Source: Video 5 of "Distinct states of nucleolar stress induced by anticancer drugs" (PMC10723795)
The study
The authors treat human cells with a library of anticancer compounds, score nucleolar organisation by imaging, and then examine selected drug classes in more detail, including inhibitors of cyclin-dependent kinases (CDKs).

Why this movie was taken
It is the washout experiment for flavopiridol, a pan-CDK inhibitor. A human RPE1 cell (hTERT-immortalised, not cancer-derived) stably expressing eGFP-nucleolin was kept in 10 µM flavopiridol for 5 h, then the drug was washed out before imaging. Nucleolin is a protein of the granular component of the nucleolus. Left panel: eGFP-nucleolin fluorescence in greyscale. Right panel: the same field with eGFP-nucleolin in green over phase contrast. Live spinning-disk imaging, 60x; the methods describe Z-stacks and maximum intensity projection. The printed clock gives minutes after washout and start of imaging, from 0 to 357 min; about 121 distinct frames suggests roughly 3 min between frames (inferred, not stated). Scale bar 10 µm.

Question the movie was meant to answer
After the drug is removed, does the distribution of eGFP-nucleolin in the nucleus change, and if so, how and when?

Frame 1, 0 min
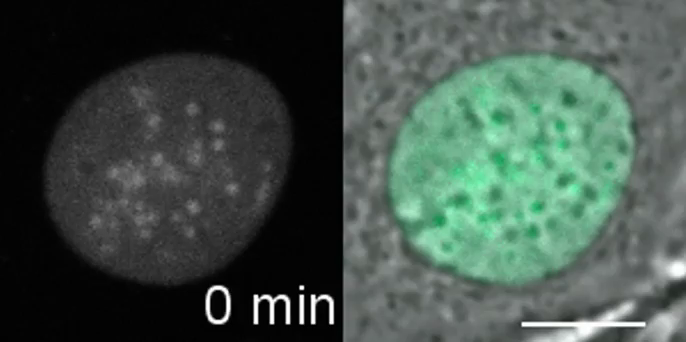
The nucleus belongs to a living RPE1 cell whose nucleoli have lost their normal organisation. In an untreated human cell, a few large nucleoli form around rDNA repeats: RNA polymerase I makes pre-rRNA at the inner fibrillar regions, and the transcript is processed and assembled into ribosomal subunits outward through the granular component, where nucleolin concentrates. These layers behave as condensates held together by continuing rRNA production and many weak RNA-protein contacts. CDKs support this: CDK9 drives RNA polymerase II elongation, and CDK activity is also linked to rRNA synthesis and processing. In other work, CDK inhibitors such as flavopiridol and DRB disperse nucleoli.

After 5 h in flavopiridol, eGFP-nucleolin fills the nucleoplasm as a diffuse pool, with only a few dozen weak foci, roughly 1 µm or smaller, scattered singly and in loose clusters. No large, bright granular compartment remains. Phase contrast agrees, showing small dense bodies instead of large nucleoli; some coincide with nucleolin foci, others carry little extra nucleolin. The foci may be nucleolar remnants, perhaps on unravelled rDNA, but nucleolin alone cannot establish that. The smooth nuclear outline and nuclear retention of nucleolin argue against gross nuclear breakdown. Washout now tests whether restored kinase activity lets nucleolin reconcentrate.

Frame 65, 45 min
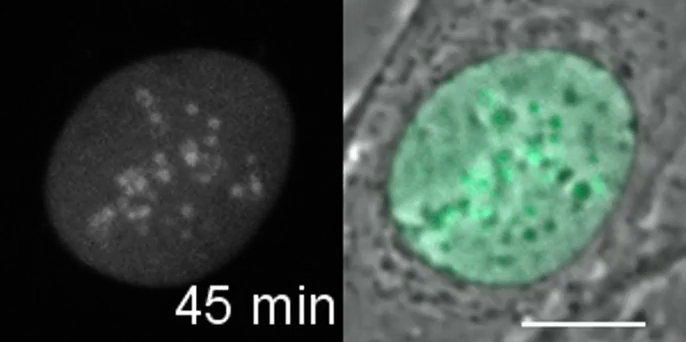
The nucleus is starting to regather nucleolin, but only locally and partially: after 45 min the nucleoplasmic pool is still prominent, only about a tenth dimmer than at the start, and no large granular compartment has formed. Over roughly the first 30 min the foci change little. They then draw into tighter groups, and by 45 min several near the nuclear centre are brighter and better defined. The faint streak near one nuclear edge has resolved into a few distinct foci. Some clusters look like small rings or lobes, as if nucleolin were collecting around a nucleolin-poor core, though this is near the resolution limit.

Renewed CDK activity is probably restoring rRNA synthesis and processing, giving nucleolin more RNA to bind at scattered rDNA sites, but transcription is not measured here. Near the same edge, a phase-dense body enlarges and darkens. It carries a weak nucleolin focus of its own, up to about twice the nucleoplasmic level, but is only partly covered by it. Dense material and nucleolin may therefore be reassembling partly out of step at first, although a focus shift could also darken that body.

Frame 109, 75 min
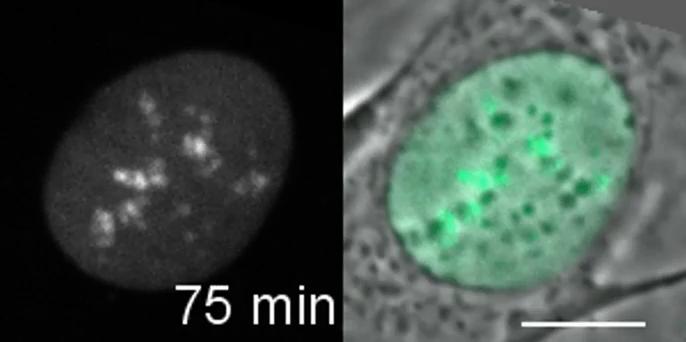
The nucleus is now concentrating nucleolin into a few preferred sites rather than strengthening every focus equally. The cluster near the nuclear centre, the foci in the middle and the faint group near one end of the nucleus brighten together from about 50 min, with no clear leader. The middle foci join into an almost continuous bar by 75 min. Meanwhile several isolated foci fade, and the ring-like outlines become harder to pick out.

Neighbouring foci are probably coalescing as strands of rDNA draw together, while sites with more new pre-rRNA outcompete weaker ones for nucleolin. Recruitment from the nucleoplasm probably feeds them too: the sites brighten in place while the pool falls to about 85% of its starting brightness, though bleaching could account for part of that fall.

Many phase-dense bodies still lack extra nucleolin and lie beside the bright clusters, so the two materials remain largely unmixed. The dense body near the nuclear edge has stopped enlarging, which weakens the earlier idea that it was steadily reassembling.

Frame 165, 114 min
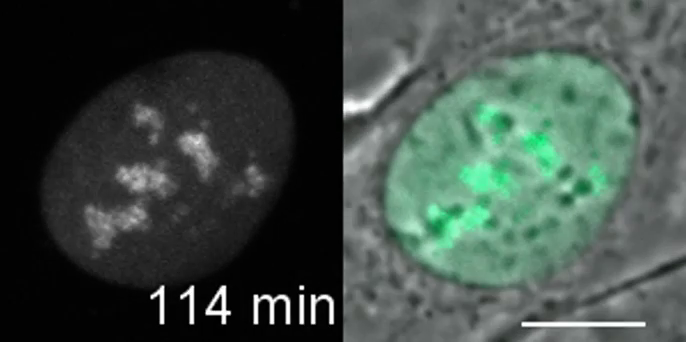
The nucleus is now building broad nucleolin territories out of its beads and bars, and growth comes more from added area than from brighter peaks. By 114 min most of the concentrated nucleolin lies in about five irregular patches. The bar in the middle thickens gradually into a lobed patch, the central cluster elongates, and the two groups near one end of the nucleus, still separable at 108 min, are bridged by 114 min. Isolated foci elsewhere keep fading.

The patches stay lobed and mottled, with small nucleolin-poor spots inside, instead of rounding up like simple fused droplets. Probably each contains several active rDNA sites, with granular material filling in around them as pre-rRNA accumulates and chromatin restraining its shape.

Some phase-dense bodies are also changing: the one beside the middle patch pales as nucleolin spreads there, while others persist unfilled next to nucleolin. Dissolution or mixing could explain the paling, but so could movement out of focus.

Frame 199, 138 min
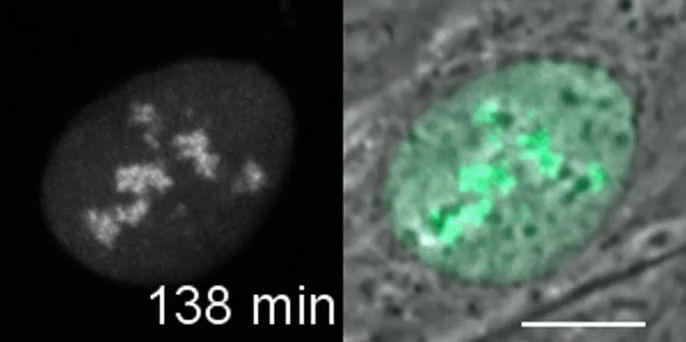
The nucleus is now filling in its existing nucleolin territories rather than starting new ones. The same five or so patches persist from 114 to 138 min and grow unevenly. The beads near one nuclear edge draw into a compact, brighter cluster, and the middle patch gains nucleolin and becomes more evenly filled. Most remaining small foci are now barely detectable. The smallest patch does not grow, and its trailing piece is almost detached. The recently bridged groups stay joined only by a narrow neck, so contact has not led to rapid rounding.

This slow, local change suggests that the main sites are set and now mature in place, probably as pre-rRNA and its processing factors accumulate while chromatin limits fusion. The nucleoplasmic pool is down to about three quarters of its starting brightness, which fits continued recruitment, with bleaching or focus as possible contributors. Most nucleolin is still outside the patches, so recovery is incomplete.

The dense body beside the patch near the nuclear edge still carries only a weak nucleolin focus, but the patch is beginning to spread over it. A dense streak by the smallest patch is faint at 138 min, but the nuclear border also blurs, so a focus shift could explain its loss.

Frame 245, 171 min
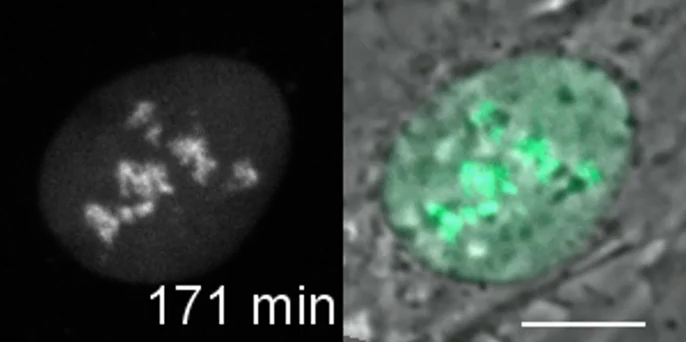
The nucleus is rearranging its existing nucleolin territories, with no large gain in nucleolin. The same main patches persist to 171 min, the nucleoplasmic pool remains at about 70% of its starting brightness, and one faint isolated focus below the middle patch is still just detectable. The junction between the two recently bridged groups thins: from about 147 min the inner group bends toward the middle patch, and by 159 min it is a short chain of beads only weakly linked to the outer group. The middle patch opens into lobes around nucleolin-poor spaces, so the more even filling noted at 138 min did not last.

Contact is therefore reversible, which favours granular material tethered to several moving rDNA segments over freely fusing droplets. Chromatin motion probably pulls these segments together and apart, though rotation in depth could also alter a projected outline.

The edge patch now spreads over part of the dense body beside it, so phase-dense material and nucleolin begin to coincide there, by mixing or by overlap in depth. The phase-bright spots shifting across the nucleus have no matching nucleolin signal and are probably cytoplasmic vesicles above or below it.

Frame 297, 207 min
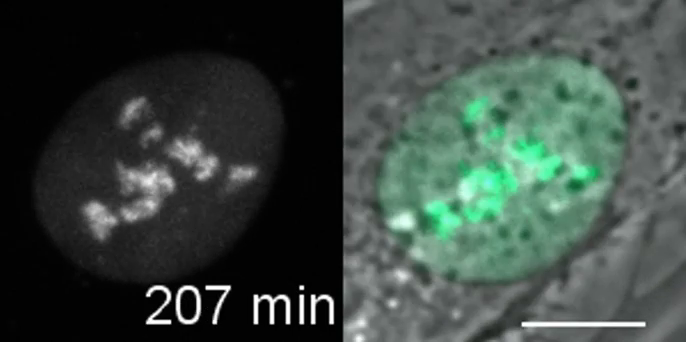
The nucleus is still repartitioning its nucleolin territories, and some partners have now changed. The chain of beads that was loosely tied to the outer group thickens from about 195 min. By 207 min it is a compact lobe pressed against the middle patch, with only a weak link on its outer side. Meanwhile the patch toward the edge narrows into two lobes, and the smallest patch separates further from its trailing piece. Consolidation and partial separation are therefore happening together over tens of minutes.

This supports granular material tethered to moving rDNA. The thickening lobe probably combines local compaction with recruitment as pre-rRNA accumulates, though a turn in depth could contribute. The nucleoplasmic pool has fallen to about two thirds of its starting brightness and the patches now hold about a quarter of the nuclear signal, so much nucleolin has been regathered but most remains dispersed.

The edge patch now largely covers the dense body beside it, so phase-dense and nucleolin-rich material coincide there, though overlap in depth is possible. A dense body beside the smallest patch remains unfilled. The brighter overlay at the middle patch is a passing phase-bright body, probably a vesicle, not extra nucleolin.

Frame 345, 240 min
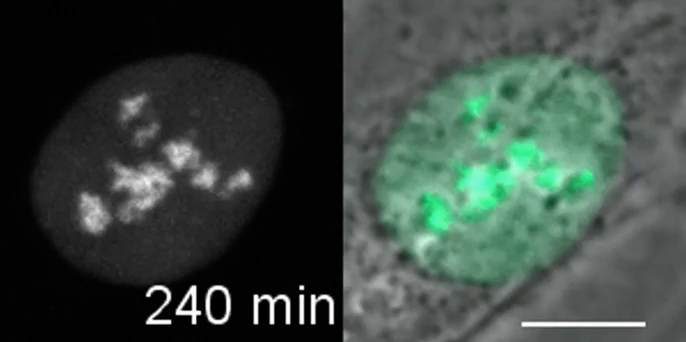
The nucleus is still redistributing nucleolin among its existing territories, with local compaction and another exchange of partners. The lobe that had joined the middle patch blends further into it, and by 240 min the nucleolin-poor gap between them is largely filled. The outer group tightens from an irregular cluster into a smoother oval by about 228 min, and its link to the middle patch weakens. Meanwhile the two-lobed patch on the other side begins to divide at a thinning neck: its larger lobe comes up against the middle patch, while its smaller lobe now lies closer to the patch near the nuclear edge.

Contacts are therefore made and lost within one nucleus, as expected if granular material maturing around active rDNA is still carried by moving chromatin. Rotation in depth could contribute. The nucleoplasmic pool no longer falls, so the rapid phase of regathering appears to be over.

Near the nuclear edge, the elongated dense body lies largely within the nucleolin patch, while a smaller dense body beside it stays unfilled. The nucleus is therefore rebuilding at least one body that is both phase-dense and nucleolin-rich, unless the two are only stacked in depth.

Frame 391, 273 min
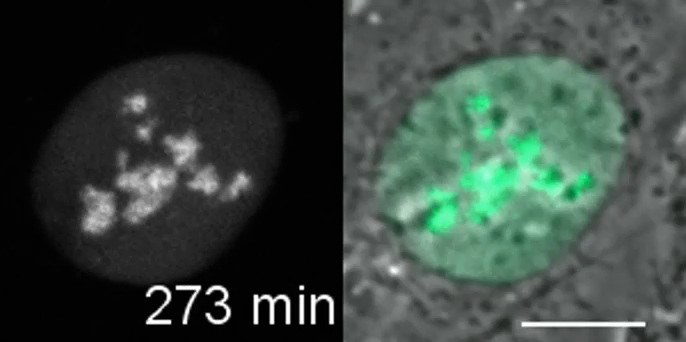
The nucleus is still remodelling its nucleolin territories, mostly by loosening and budding, with only slight growth. The middle patch's side arm thins and pinches off as a small bead by about 261 min, and a nucleolin-poor cleft then divides the patch into two lobes by 273 min. The outer group, a smooth oval at 240 min, broadens and opens around nucleolin-poor spots, so its rounding was temporary. The smallest patch and its trailing piece each condense into brighter, more compact spots.

These two spots keep about the same total nucleolin while they brighten, so they are compacting rather than losing nucleolin to larger sites. Reopening of the larger territories again favours chromatin-tethered material, with the gaps possibly holding fibrillar regions or chromatin.

By the nuclear edge, the elongated dense body now lies within bright nucleolin, at about three times the nucleoplasmic level. The lobe between it and the middle patch also holds a dense core. Phase-dense and granular material are therefore increasingly found together, as in an ordinary nucleolus, but projected fluorescence cannot exclude stacking in depth. The dense body beside the elongated one is lost by about 246 min, perhaps through defocus.

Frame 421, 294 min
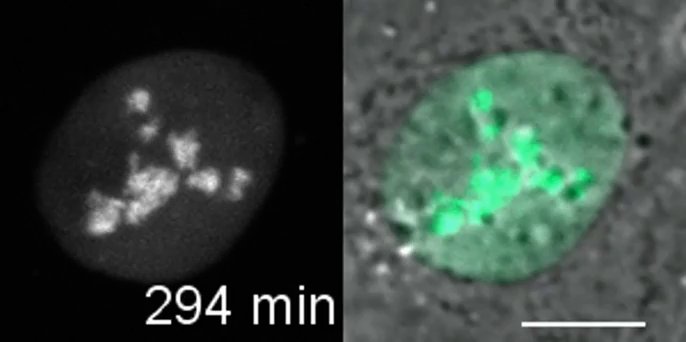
The nucleus is bringing two of its largest nucleolin territories back together, reversing part of the loosening seen by 273 min. The middle patch closes most of its cleft and becomes a more continuous, though still mottled, mass. The outer group stays separate until about 285 min, but by 294 min it joins the middle patch by a definite bridge. An earlier contact here was lost, so this need not be lasting fusion, and overlap in depth could mimic it. On the other side, the large lobe that had come up against the middle patch pulls partly away.

Maturation is uneven: the lobe between the middle and edge patches tightens, while the edge patch opens into two parts. Granular material probably fills in around active rDNA while chromatin carries the sites together or apart. The pinched-off bead and the trailing piece of the smallest patch persist, so any transfer to larger sites is slow. The nucleoplasmic pool is steady at about three quarters of its starting brightness, except on one flank, where it begins to dim before vesicles gather there.

The phase-bright body crossing near the middle has no matching nucleolin peak and is probably a vesicle.

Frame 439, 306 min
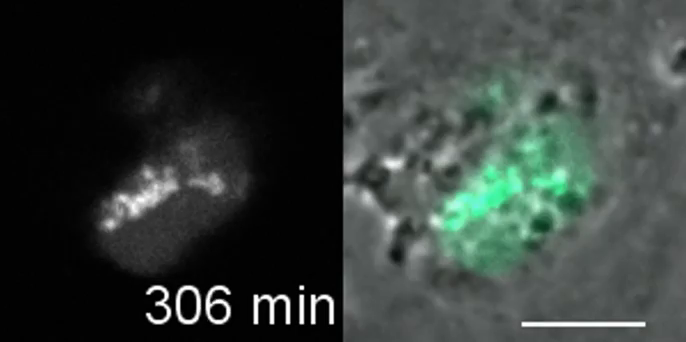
The nucleus probably keeps its nucleolin territories through this interval. From 294 to 303 min the same patches persist, and the outer group stays against or very close to the middle patch. The abrupt change at 306 min, when much of the nuclear outline vanishes and several patches dim, is most likely a focus shift: phase texture changes across the field, and a body far from the nucleus turns from bright to dark. It should not be read as nuclear shrinkage or renewed nucleolin dispersal, although sudden cell contraction is not fully excluded.

The shifted view shows the middle and outer groups as one beaded band with nucleolin-poor gaps, consistent with granular material around several rDNA sites, though out-of-focus overlap could join them.

Phase-bright bodies, probably vesicles, gather over one flank by 303 min, where nucleoplasmic nucleolin is somewhat dimmer. At 306 min organelles occupy that nucleolin-poor area, so the cytoplasm may be indenting the nucleus there.

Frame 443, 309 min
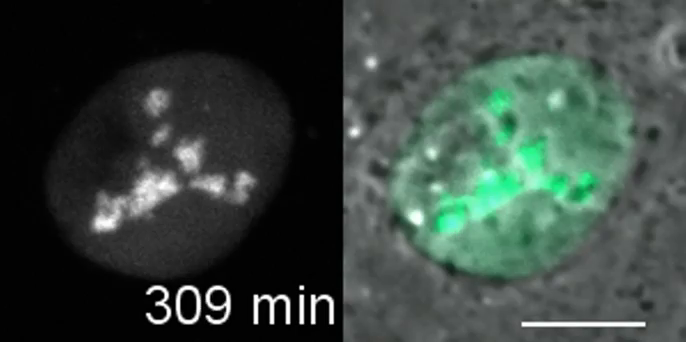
The nucleus has kept its nucleolin territories. By 309 min the full oval outline, the diffuse pool and every main patch are back, including the smallest patch and its trailing piece. Nucleoli could hardly disperse and rebuild the same pattern within 3 min, so this strongly supports a focus shift at 306 min and makes sudden contraction unlikely.

The outer group and middle patch meet at a narrow waist rather than forming the even band seen at 306 min, so contact persists without clear merging. The edge patch remains two lobes with a thin link. Granular material probably still surrounds separate rDNA sites that chromatin holds apart. A dense body beside the trailing piece still lacks extra nucleolin.

Nucleolin remains dimmer on the flank under the vesicles, which supports a local indentation or thinning there. A smooth arc borders the middle and edge patches, possibly a nuclear fold along which they lie, but the projection cannot establish this.

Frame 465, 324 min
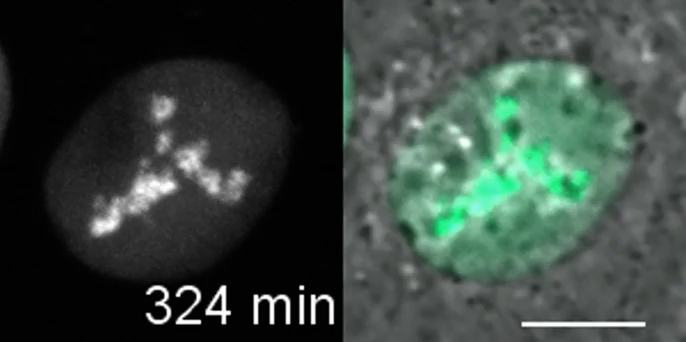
The nucleus is exchanging partners among its nucleolin territories again. The inner part of the edge patch, which pointed toward the middle patch at 309 min, shortens and turns toward the separate lobe between them, and the two are clearly linked by about 318 min. Over the same minutes that lobe joins the large lobe on its inner side, so by 324 min a beaded chain runs from there to the outer part of the edge patch. The chain stays separated from the middle patch by a narrow gap. Chromatin motion probably swung rDNA-bearing segments and their granular material from one neighbour to another; the chain's uneven outline argues against liquid-like rounding so far, and overlap in depth could mimic contact.

The middle and outer groups stay joined at their waist, and the nucleoplasmic pool shows no clear change. The arc bordering the patches is no longer evident, which weakens the idea of a stable nuclear fold. Nucleolin remains dimmer beneath the shifting vesicles, consistent with lasting local indentation.

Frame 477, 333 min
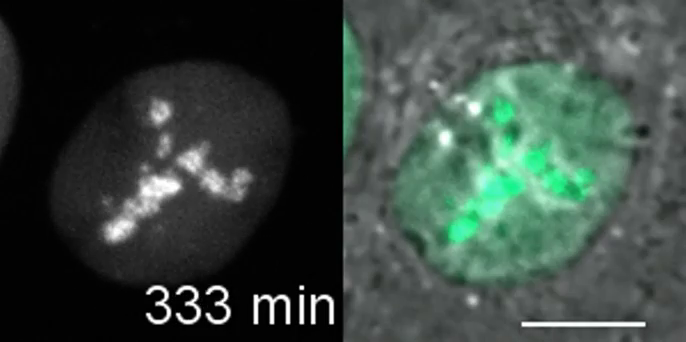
The nucleus mostly holds its nucleolin territories, with one local change in the outer group. Between 324 and 333 min its lobed end compacts into a smoother oval and shifts slightly inward with the nearby nuclear edge, still joined to the middle patch. Its small side lobe does not follow: it thins and is left as a faint, detached speck by 333 min. Most granular material probably condenses around the more active rDNA, while a weakly active or separately tethered segment loses nucleolin or stays behind; a small turn in depth could contribute. The chain formed by 324 min persists, so that partner exchange was not momentary, but its outer part still curls around a nucleolin-poor space.

The vesicles move toward the nuclear border, and the flank they leave becomes more even in nucleolin, while dimness remains nearer them. This supports cytoplasmic indentation but corrects "lasting": it appears to shift with the organelles. The dense body between the smallest patch and its trailing piece remains unfilled.

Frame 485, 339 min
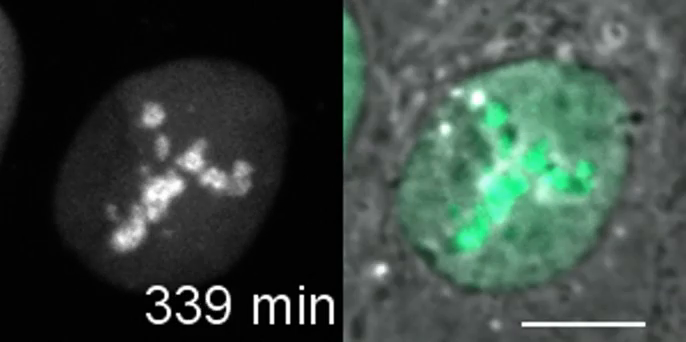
The nucleus keeps the same nucleolin territories while it turns within its cell, and the outer group loosens again. Its smooth oval of 333 min broadens by 336 min and shows nucleolin-poor spots by 339 min, while the joined middle patch becomes shorter and more mottled. Their band also lies at a steeper angle, because the whole pattern and the nuclear outline rotate together by about 8° in 6 min while the surrounding cytoplasm does not. The rotation is probably driven by the cytoskeleton, which is not labelled here, and it shows that much of the change in angle is not local chromatin movement.

The detached side lobe, a faint speck at 333 min, is clearer within 3 min and persists. Its fading was therefore more likely a turn in depth or focus than the nucleolin loss I suggested. A weak focus also appears beside the band by 336 min, too faint to call a new nucleolar site.

The chain toward the nuclear edge stays linked through its junctions as it turns, so that partnership has now lasted at least 15 min. The nucleoplasmic pool shows no clear loss.

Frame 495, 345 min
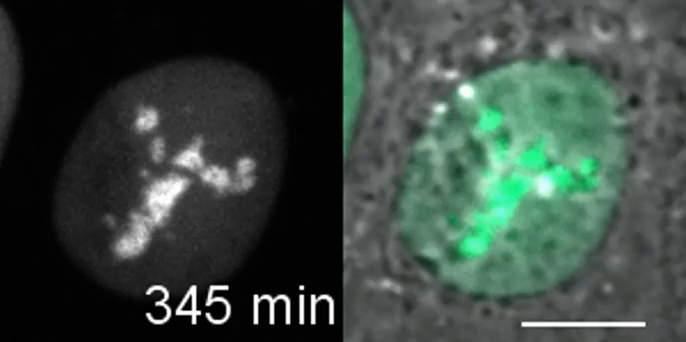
The nucleus keeps the same nucleolin territories, turns by about another 5° within its cell, and reshapes the territories only locally over these 6 min. The middle patch and outer group, mottled at 339 min, draw into a more continuous band by 345 min. The middle patch also extends a blunt corner toward the neighbouring lobe, which itself becomes angular, but a narrow gap still separates them. Corners like these would be expected to round off in a freely flowing droplet, so granular material is probably being held in shape by attached rDNA and chromatin, although a small turn in depth could also alter the outlines.

The chain stays continuous, and its outer part remains beaded around a nucleolin-poor space. The detached side lobe persists, faint, which fits a separate site rather than one being absorbed.

The vesicles continue outward across the nuclear border, yet the flank inside it stays dim and uneven, so indentation by these vesicles alone does not explain the dimness. The nucleoplasmic pool shows no clear loss.

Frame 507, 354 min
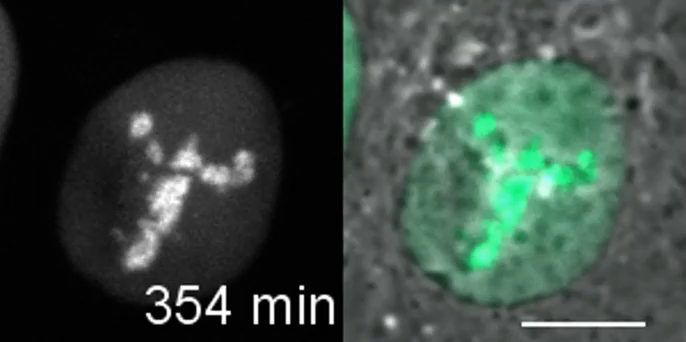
The nucleus keeps its nucleolin territories but loosens the band it had drawn together by 345 min, so that continuity was temporary. The waist between middle patch and outer group narrows slightly by 348 min. Nucleolin-poor spaces then open, giving the outer group a ring-like outline by 351 min, and by 354 min the middle patch is broader and ragged. The granular material is probably being reshaped around chromatin or fibrillar regions, which nucleolin alone cannot identify. The band also steepens because the nucleus turns about another 8° against a cytoplasm that does not turn, carrying all its territories with it.

The middle patch and neighbouring lobe now face each other across a thin slit without merging. Such close apposition without fusion again favours tethering to separate rDNA segments over free droplet behaviour. The faint side lobe persists.

The flank stays dim, and its dim zone widens, with the vesicles now at the nuclear border and no longer over it. Nearly six hours after washout, nucleolin has regathered strongly, but a nucleoplasmic pool remains. The territories' irregular outlines are not themselves a defect, since untreated RPE1 nucleoli in companion recordings are also lobed.

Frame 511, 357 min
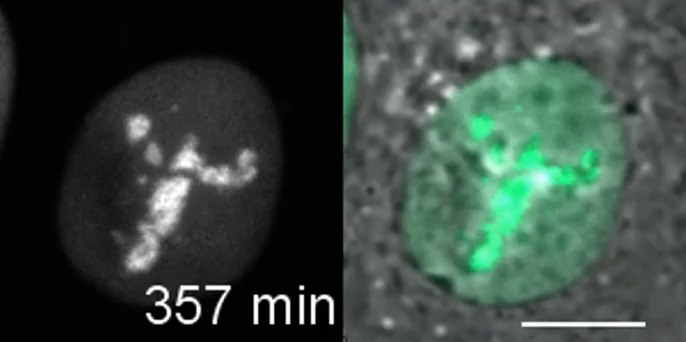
The nucleus ends the recording with the same nucleolin territories and only small changes in shape. The edge patch's beads link into a more continuous strand, and its outer end opens into a hook around a nucleolin-poor space. The middle patch and neighbouring lobe still face each other across a thin slit, and the outer group keeps a nucleolin-poor centre. Granular material probably remains tethered to several rDNA segments, although turning in depth could alter these outlines. A very faint new speck appears apart from the patches, but one frame cannot establish a new site.

The edge strand is now phase-dense along its length, while the dense body beside the trailing piece still lacks strong nucleolin, so the two materials have rejoined only in places.

Over 357 min, nucleolin has gone from scattered weak foci to a few bright, irregular territories. The share of signal concentrated in them rises from about 5% to 19% in the first two hours, 27% by 207 min and about 29% near the end. Dispersal is therefore substantially but incompletely reversible in this cell. Untreated RPE1 nucleoli in companion recordings are lobed too and cover a similar part of the nucleus, but stand six to eight times above the nucleoplasm, against about three here. Renewed rRNA production is the likely driver, though it was not measured.

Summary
The nucleolus is probably held together by continuing rRNA production: pre-rRNA made at rDNA is processed in the granular component, where nucleolin concentrates. After 5 h in flavopiridol, this nucleus had nucleolin spread through the nucleoplasm, with only small, weak foci (0 min); other work describes a similar break-up of the granular component into beads when RNA polymerase II elongation is blocked with DRB (PMC13743745). After washout the foci changed little for about 30 min, then tightened by 45 min. They joined into beads and bars by 75 min and broadened into about five irregular patches by 114 min, while most isolated foci faded. Filling then slowed, levelling off by about 200 min, and the nucleus mainly remodelled these patches, which touched, separated, exchanged neighbours and reopened around nucleolin-poor spaces. Granular material is probably anchored to several rDNA segments carried by chromatin. From about 324 min the whole nucleus also turned by roughly 25–30° within a cytoplasm that did not turn.

The nucleoplasm dims as the patches fill, to about 85% of its starting brightness at 75 min, 73% near 138 min and two thirds by 207 min, then recovers slightly. This fits recruitment into the patches. Total nuclear signal also falls by about a fifth by 150 min and later returns, so focus, bleaching or display changes contribute. The dimming at 306 min was most likely a focus shift.

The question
Yes: nucleolin moves from a largely diffuse distribution with scattered foci into a few bright, irregular territories. Regathering is visible by 45 min, bars form by 75 min, and the main pattern is present by 114 to 138 min. The share of signal concentrated in patches rises from about 5% to 19% at two hours, 27% by 207 min and about 29% near the end.

Recovery is substantial but incomplete. Untreated RPE1 nucleoli in companion recordings are also lobed and cover a similar fraction of the nucleus, but stand six to eight times above the nucleoplasm, against about three here. Display settings may differ between recordings, so this comparison is approximate.

The movie answers only partly how: foci join, patches brighten in place and the pool dims, but the shares of coalescence and recruitment are not separated. Restored kinase activity and rRNA synthesis are inferred. One nucleus, without its own pre-drug or continued-drug record, cannot show how typical this is.

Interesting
1. Phase-dense material and nucleolin start largely apart and then come together. A dense body near the nuclear edge carries only a weak nucleolin focus for the first two hours, is partly covered by about 150 min, and lies within bright nucleolin by 264 min. This could be real mixing as the nucleolus rebuilds, or stacking in depth. The overlap is clear; its cause is not. Co-image fibrillarin, UBF, NPM1 and a speckle marker with phase z-stacks.

2. Large patches touch without lasting rounding, while the smallest becomes compact and nearly round. This could reflect tethering to several rDNA segments versus one. I am moderately confident of the behaviour, less of the cause. Track labelled rDNA in 3D, and use FRAP and RNA polymerase I inhibition to separate tethering from slow material flow.

3. One nuclear flank begins to dim by about 288 min, before vesicles gather over it, and is dim again at 351 to 357 min after they have moved off. Vesicles may deepen the dimness but do not fully explain it. It could be a thinned or indented region, or nucleolin-poor chromatin. Image lamin, DNA and an inert nuclear fluorophore in z-stacks.

